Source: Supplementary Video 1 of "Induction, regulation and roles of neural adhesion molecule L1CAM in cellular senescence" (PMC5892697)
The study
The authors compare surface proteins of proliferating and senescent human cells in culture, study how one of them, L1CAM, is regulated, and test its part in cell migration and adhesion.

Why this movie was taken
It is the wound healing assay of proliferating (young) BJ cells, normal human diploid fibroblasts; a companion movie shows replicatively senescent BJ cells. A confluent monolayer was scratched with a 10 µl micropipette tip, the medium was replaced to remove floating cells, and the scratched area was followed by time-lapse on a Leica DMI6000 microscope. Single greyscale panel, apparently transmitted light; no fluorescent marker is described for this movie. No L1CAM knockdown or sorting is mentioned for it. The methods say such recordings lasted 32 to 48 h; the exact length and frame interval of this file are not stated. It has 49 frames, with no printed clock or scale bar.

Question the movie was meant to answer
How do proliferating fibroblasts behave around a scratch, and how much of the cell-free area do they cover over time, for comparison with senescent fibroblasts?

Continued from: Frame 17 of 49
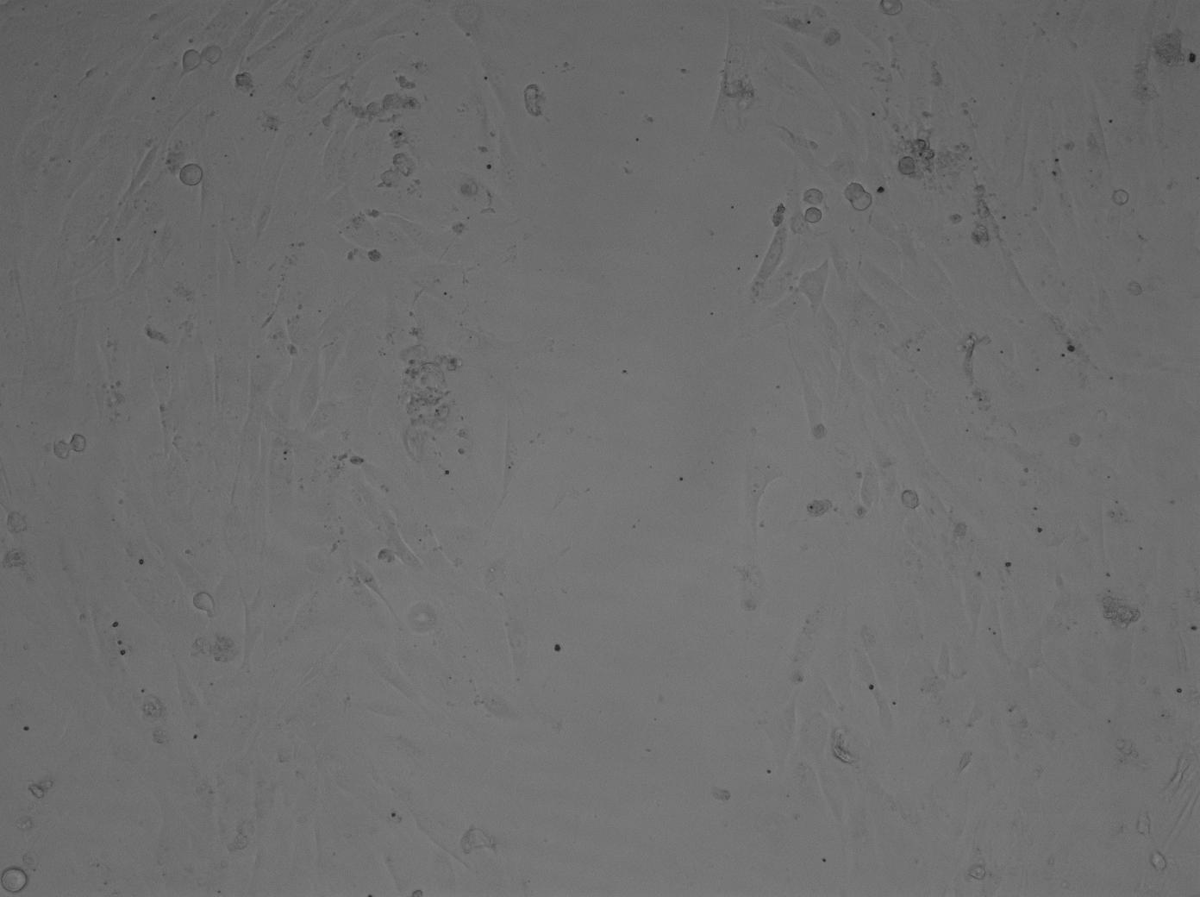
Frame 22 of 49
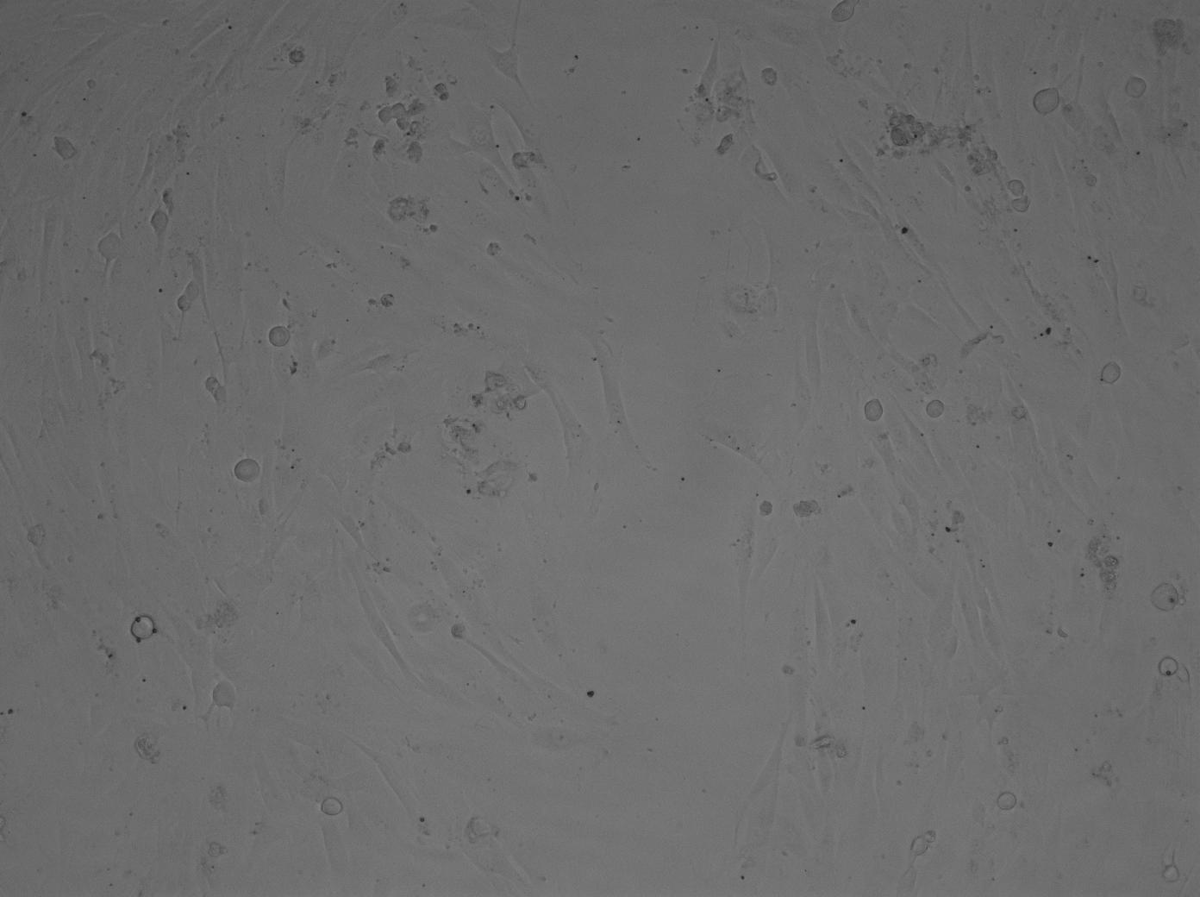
The fibroblasts keep crawling inward at about the pace they have held since the first frames, and the lane has shrunk to a narrow strip, about a seventh of the field wide, though no cell clearly bridges it. Both margins contribute about equally. On the margin opposite the hook, spindles that once lay along the wound now fan obliquely inward, and a long fibroblast midway down has pushed its tapered tip close to a curved process from the other side. On the hook margin, other spindles now fill the space around the former pioneer's position, so followers seem to be joining the leaders. The even pace suggests that individual leaders gaining and losing ground average out along each edge, and that turning inward has not yet made the cells close faster.

A debris clump on the margin opposite the hook shifts steadily inward over successive frames. It probably sticks to moving cells and is carried by them, so not all debris drifts freely as I first implied.

Behind that margin, one tailed sphere becomes touching bodies and then vanishes among flat cells; another becomes small paired bodies, then a spindle. Proliferation therefore continues, but crawling of edge cells probably accounts for most of this narrowing.

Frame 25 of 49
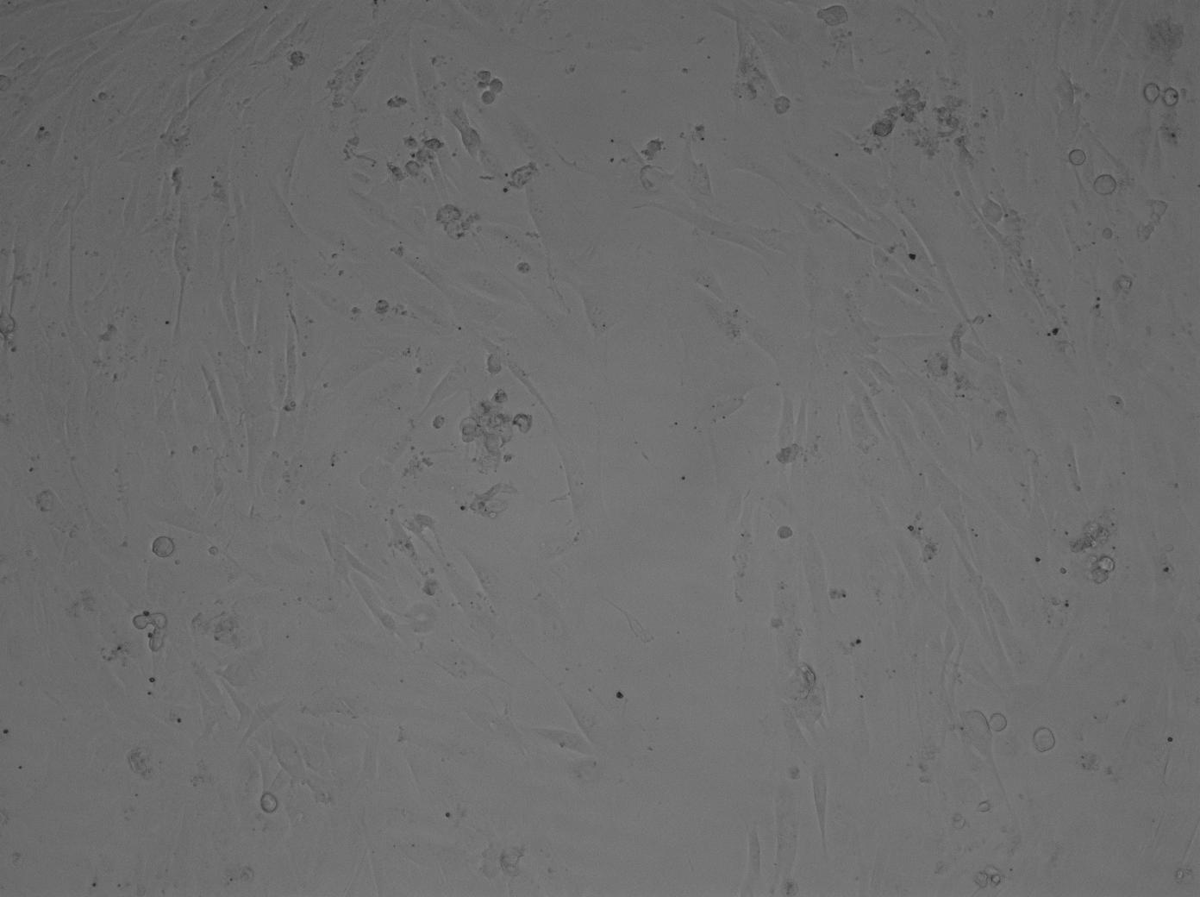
The young fibroblasts now close the wound unevenly: the upper lane narrows by crosswise turning and extension, while lower down leaders gain and lose ground. On the upper hook margin, a fibroblast swings its long axis across the lane and sends a fine process toward the opposite front, which extends thin tips of its own. They come very close, but the contrast is too faint to confirm contact. Lining up across the wound probably reflects an actin-driven front choosing free substrate over the neighbours' alignment.

The long pioneer opposite does the reverse. It keeps its tip near the far side for one frame, then shortens and backs up along the lane. Contact inhibition could do this, but no touch is visible; failed adhesion or a change of polarity is equally possible.

Just behind the upper edge on that side, a sphere becomes two touching bodies, then slender cells occupy the spot. This is the clearest division yet, with re-spreading within about a frame.

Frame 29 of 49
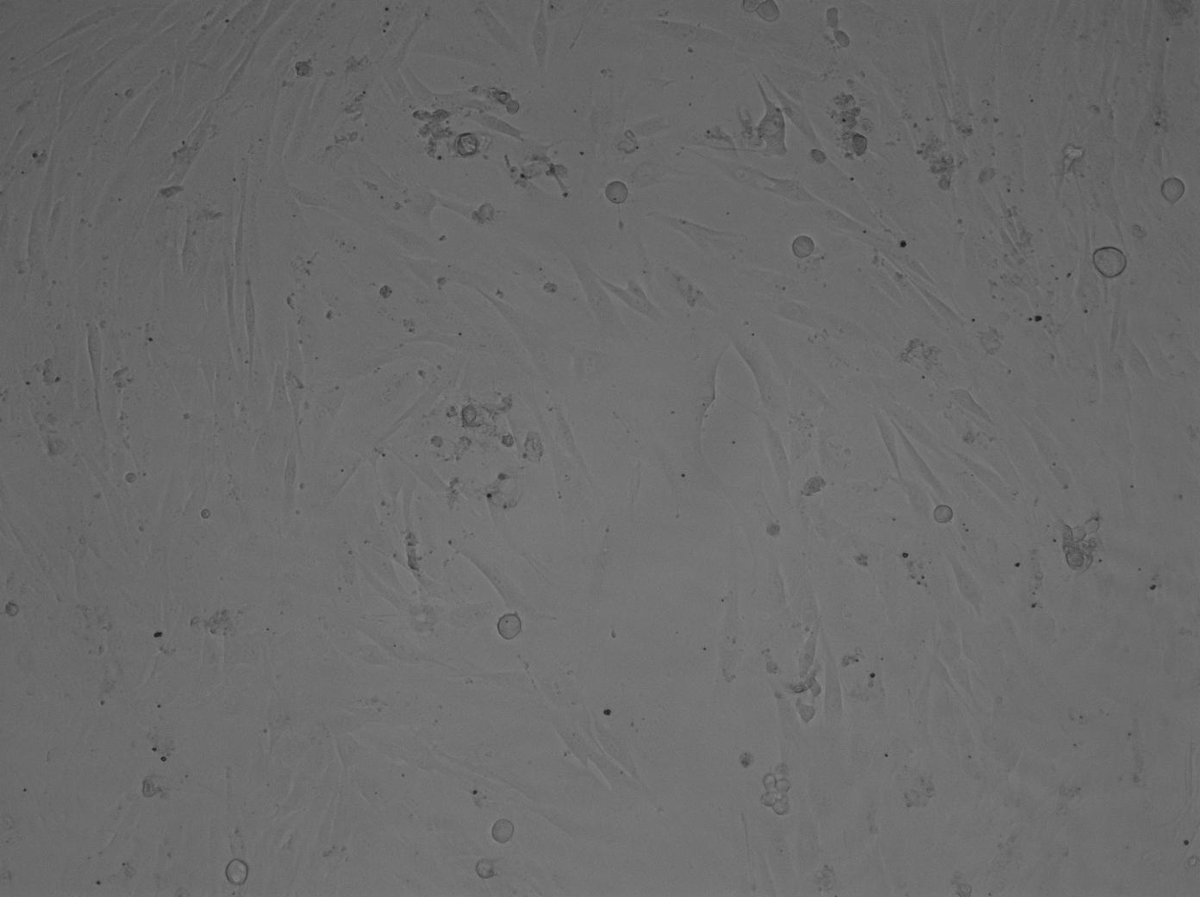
The young fibroblasts have nearly closed the upper wound, where spindles from both margins now interleave across the former lane with only small bare patches between them. Lower down, a tapering gap persists, so closure proceeds from one end of the field.

Division now occurs at the front itself. At the lower edge opposite the hook, a spindle becomes oval, rounds up, appears as a touching pair, then as two parallel spindles. This clear sequence spans four frame intervals, longer than my earlier remarks on speed implied. In the upper lane, thickened spindles stand out and two spheres follow nearby, at least one with a fine tail; they are probably rounding for mitosis while retraction fibres hold them, though no split is visible yet.

Midway down the hook margin, a leading cell develops sharp, concave edges and a thin, flattened extension into the gap. Contractile actin strung between adhesions would draw its edges inward like this. Protrusion and new cells thus fill the wound together.

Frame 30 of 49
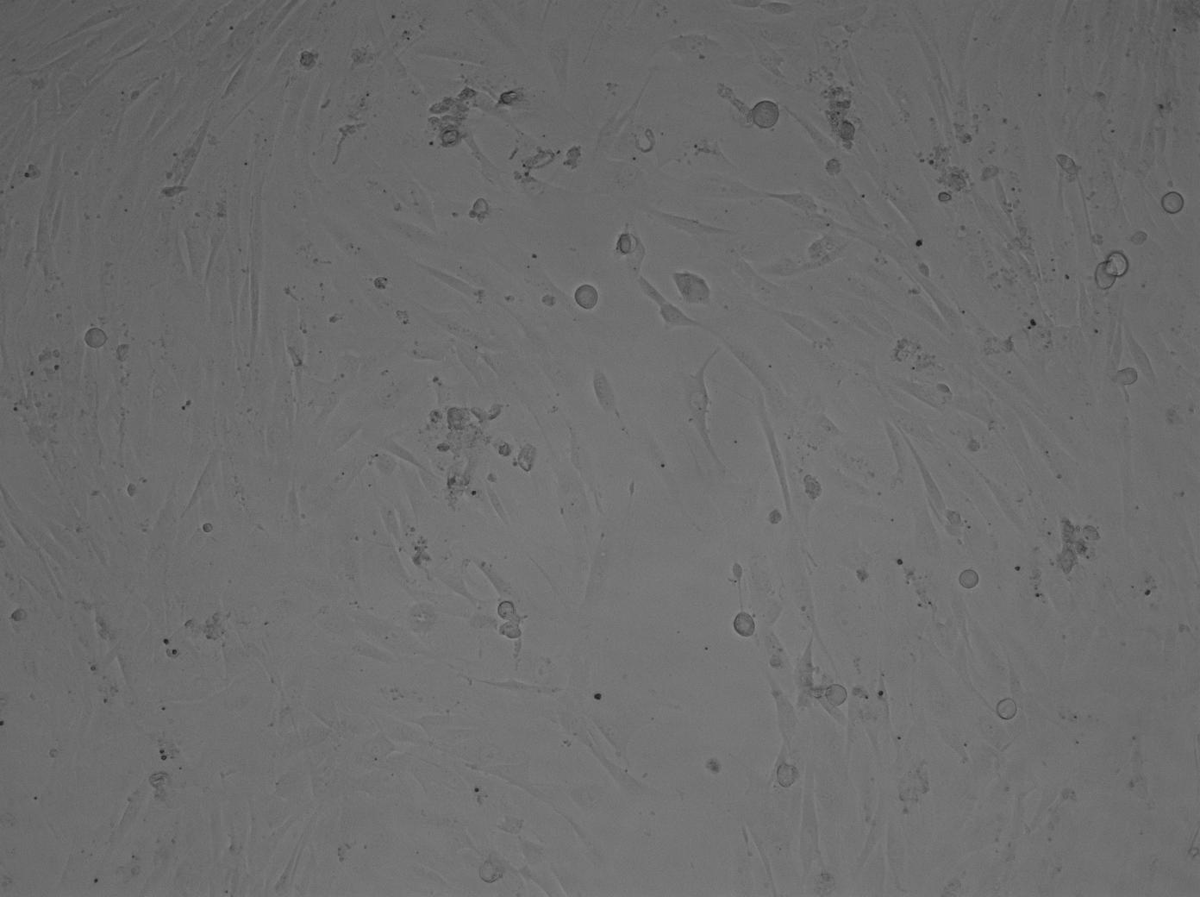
The fibroblasts at the front switch from spreading to pulling in, so they gain little new ground and the lower gap stays open. The concave-edged leader gathers its thin sheet into a compact body with a visible nucleus and long processes at both ends. Its neighbour bordering the gap narrows to a thin strand, and a short spindle with a fine tail now stands out within the gap. Myosin contraction while the tips stay anchored would produce these shapes, probably as part of the protrude-and-contract cycle.

Division continues in the upper wound. A thick, angular cell is replaced by a smooth sphere, and a granular spindle becomes a dense oval, probably early rounding. One earlier sphere gives way to flat, nucleated cells, as if re-spreading. The sphere at the lower edge becomes a touching cluster, possibly daughters. The other upper sphere is gone while one appears farther down the lane, so it may have been loose after all.

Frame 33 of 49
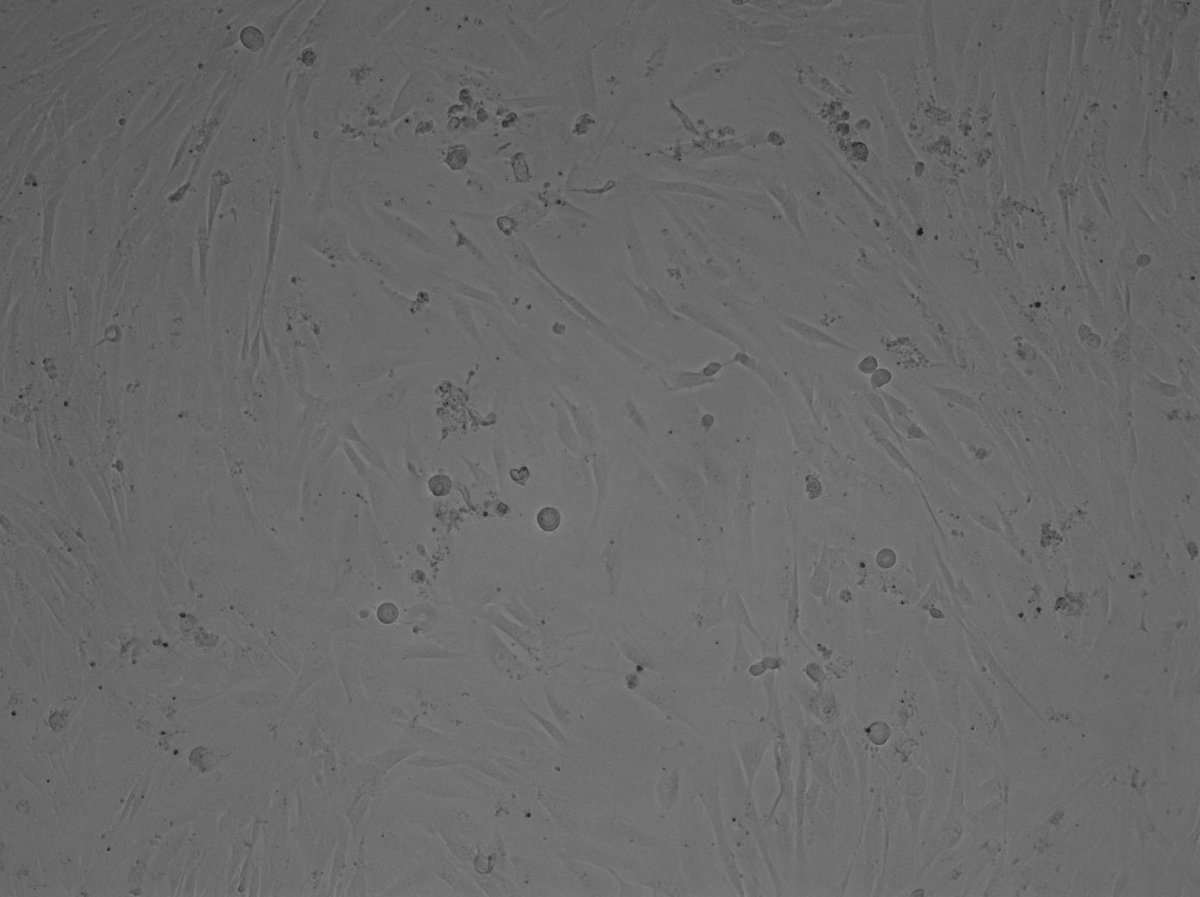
The fibroblasts now close most of the remaining wound, and several divide inside it as it fills. The bare area falls from about a twentieth of the field to a small patch; thin cells already lying in the lower gap become easier to see as focus sharpens, so the true change is probably less abrupt. The concave-edged leader of the last note is replaced by a sphere, then by a flat body in nearly the same place, where two faint, flat cells may lie by the end. I therefore correct my reading: its pulling-in was probably rounding for mitosis, not a pause in migration, although cleavage was not caught. Above it, the dense oval becomes a touching pair and then gives way to flat cells within two frames, so that one was very probably dividing.

Nearby, a new sphere is followed by two small bodies joined by a thin strand, probably daughters pulling apart on a cytokinetic bridge while re-spreading. At the edge opposite the hook, the touching cluster is replaced by flat cells, and three fresh spheres appear, either rounding or loose.

Long, oblique spindles now span the upper lane, leaving bare patches mainly lower down.

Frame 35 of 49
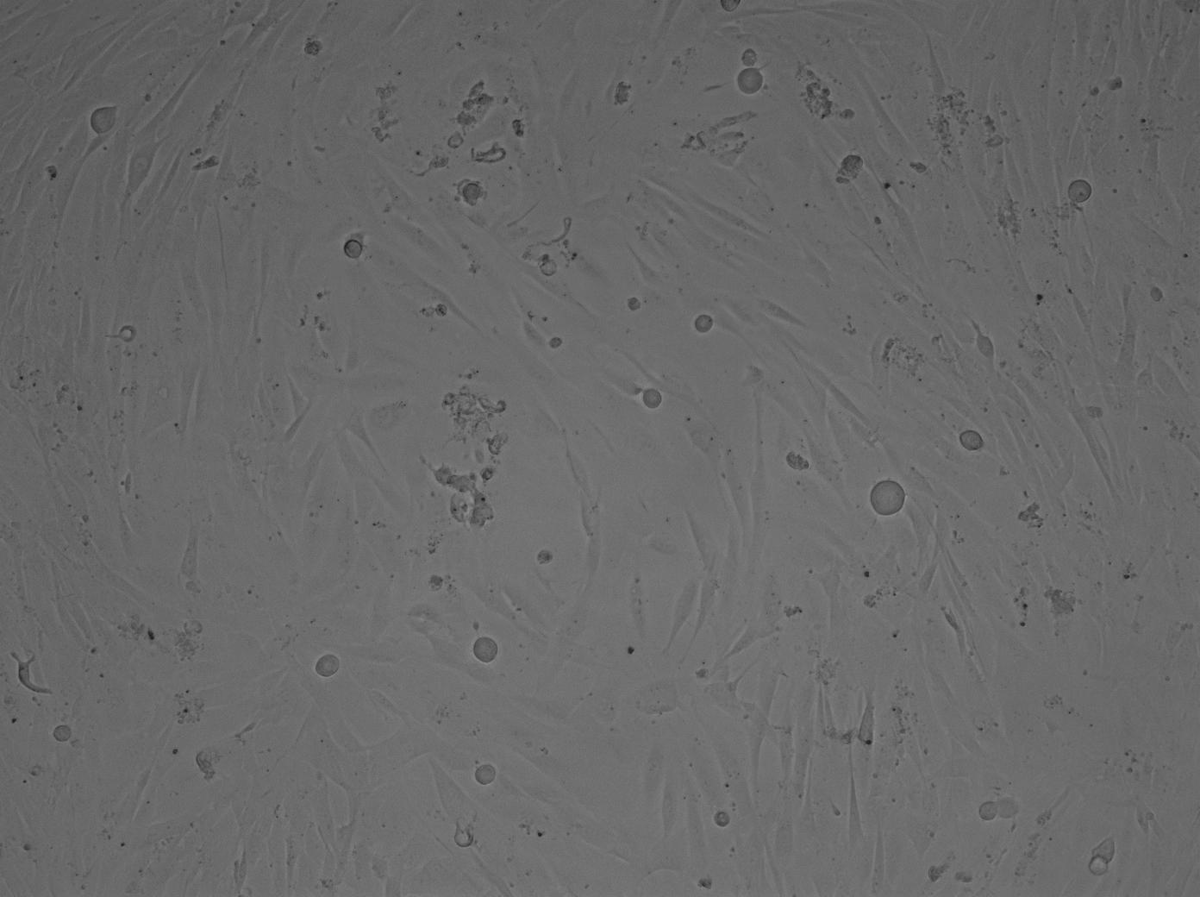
The fibroblasts have largely restored a continuous but loosely packed layer, and they keep dividing within it. One sphere bordering the lower wound becomes two touching bodies and then gives way to spindles within two frame intervals, the expected sequence of rounding, cytokinesis and re-spreading. Beside the debris near the remaining gap, another sphere turns two-lobed in nearly the same place; it then vanishes while the debris pile changes shape, so its fate is unclear.

The two bodies I took for daughters on a bridge separate: one stays as a blunt end on a long, flat process, while the other cannot be traced. This fits abscission, but a retracting cell process could look the same. In the upper former lane, two small round bodies hold their places and are larger spheres by the end, one touching a spindle's tip, so they may be rounding cells or loose ones. An unusually large sphere appears in a single frame, perhaps a swollen or floating cell.

Oblique spindles now line up along one another, probably as crowding restores alignment, and the small bare patches lower down shrink little.

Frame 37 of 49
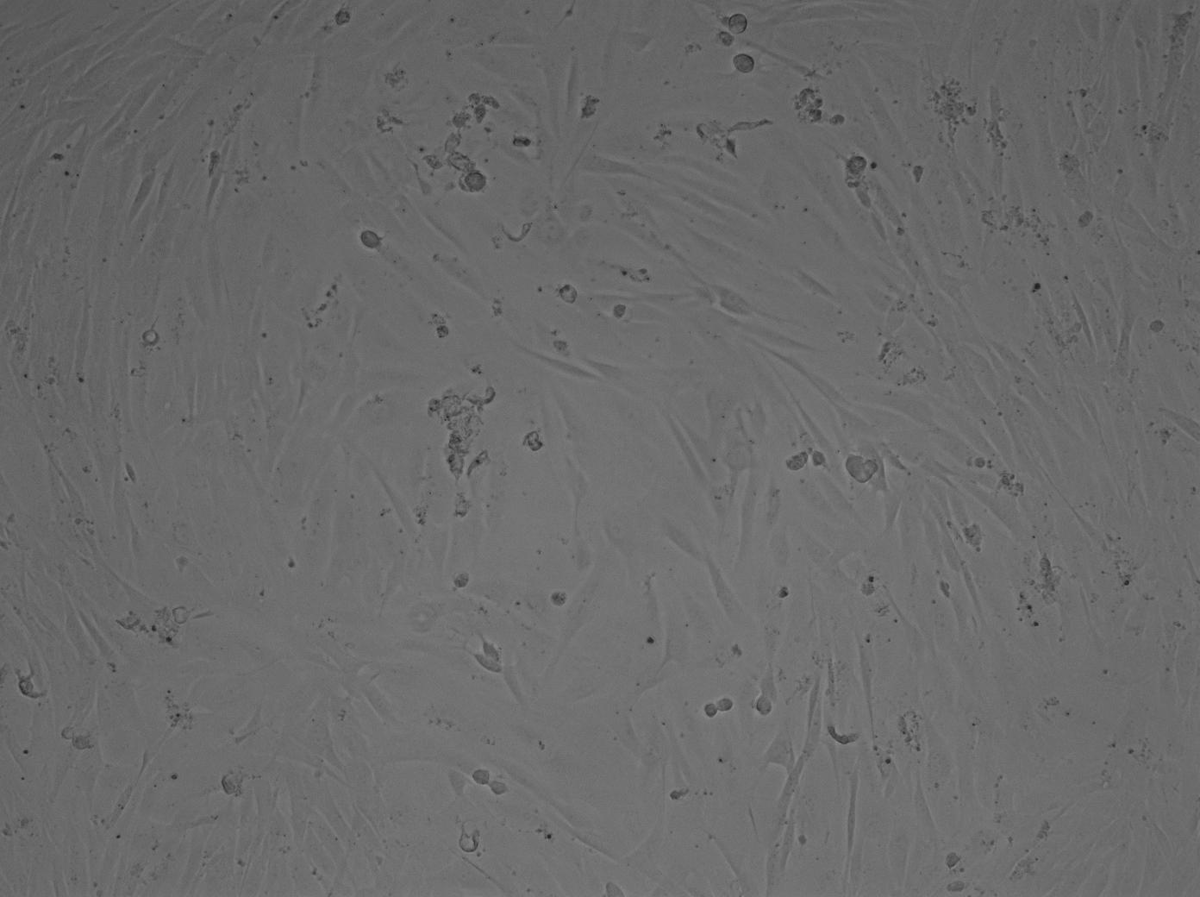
The young fibroblasts keep filling the layer from within: several rounded cells divide or re-spread while migration adds little. Near the remaining lower gap, a sphere becomes a touching pair, then a compact spindle with thin processes, so cytokinesis and the start of re-spreading fit within two frame intervals. Below it, two spheres lie side by side; then a small touching pair sits where one lay and a flat body near the other, as if one cell is cleaving while its neighbour re-spreads.

I should correct the last note: the unusually large sphere stays in place and then becomes two-lobed, so it is probably a big dividing cell, perhaps one with extra DNA, rather than a floating one. The two upper-lane spheres also give way to spindles, one by two small elongated bodies nearby, supporting mitotic rounding over loose cells.

Oblique spindles there now lengthen alongside neighbours, probably guided by crowding. The sparse patch beside the debris persists, crossed only by thin cells.

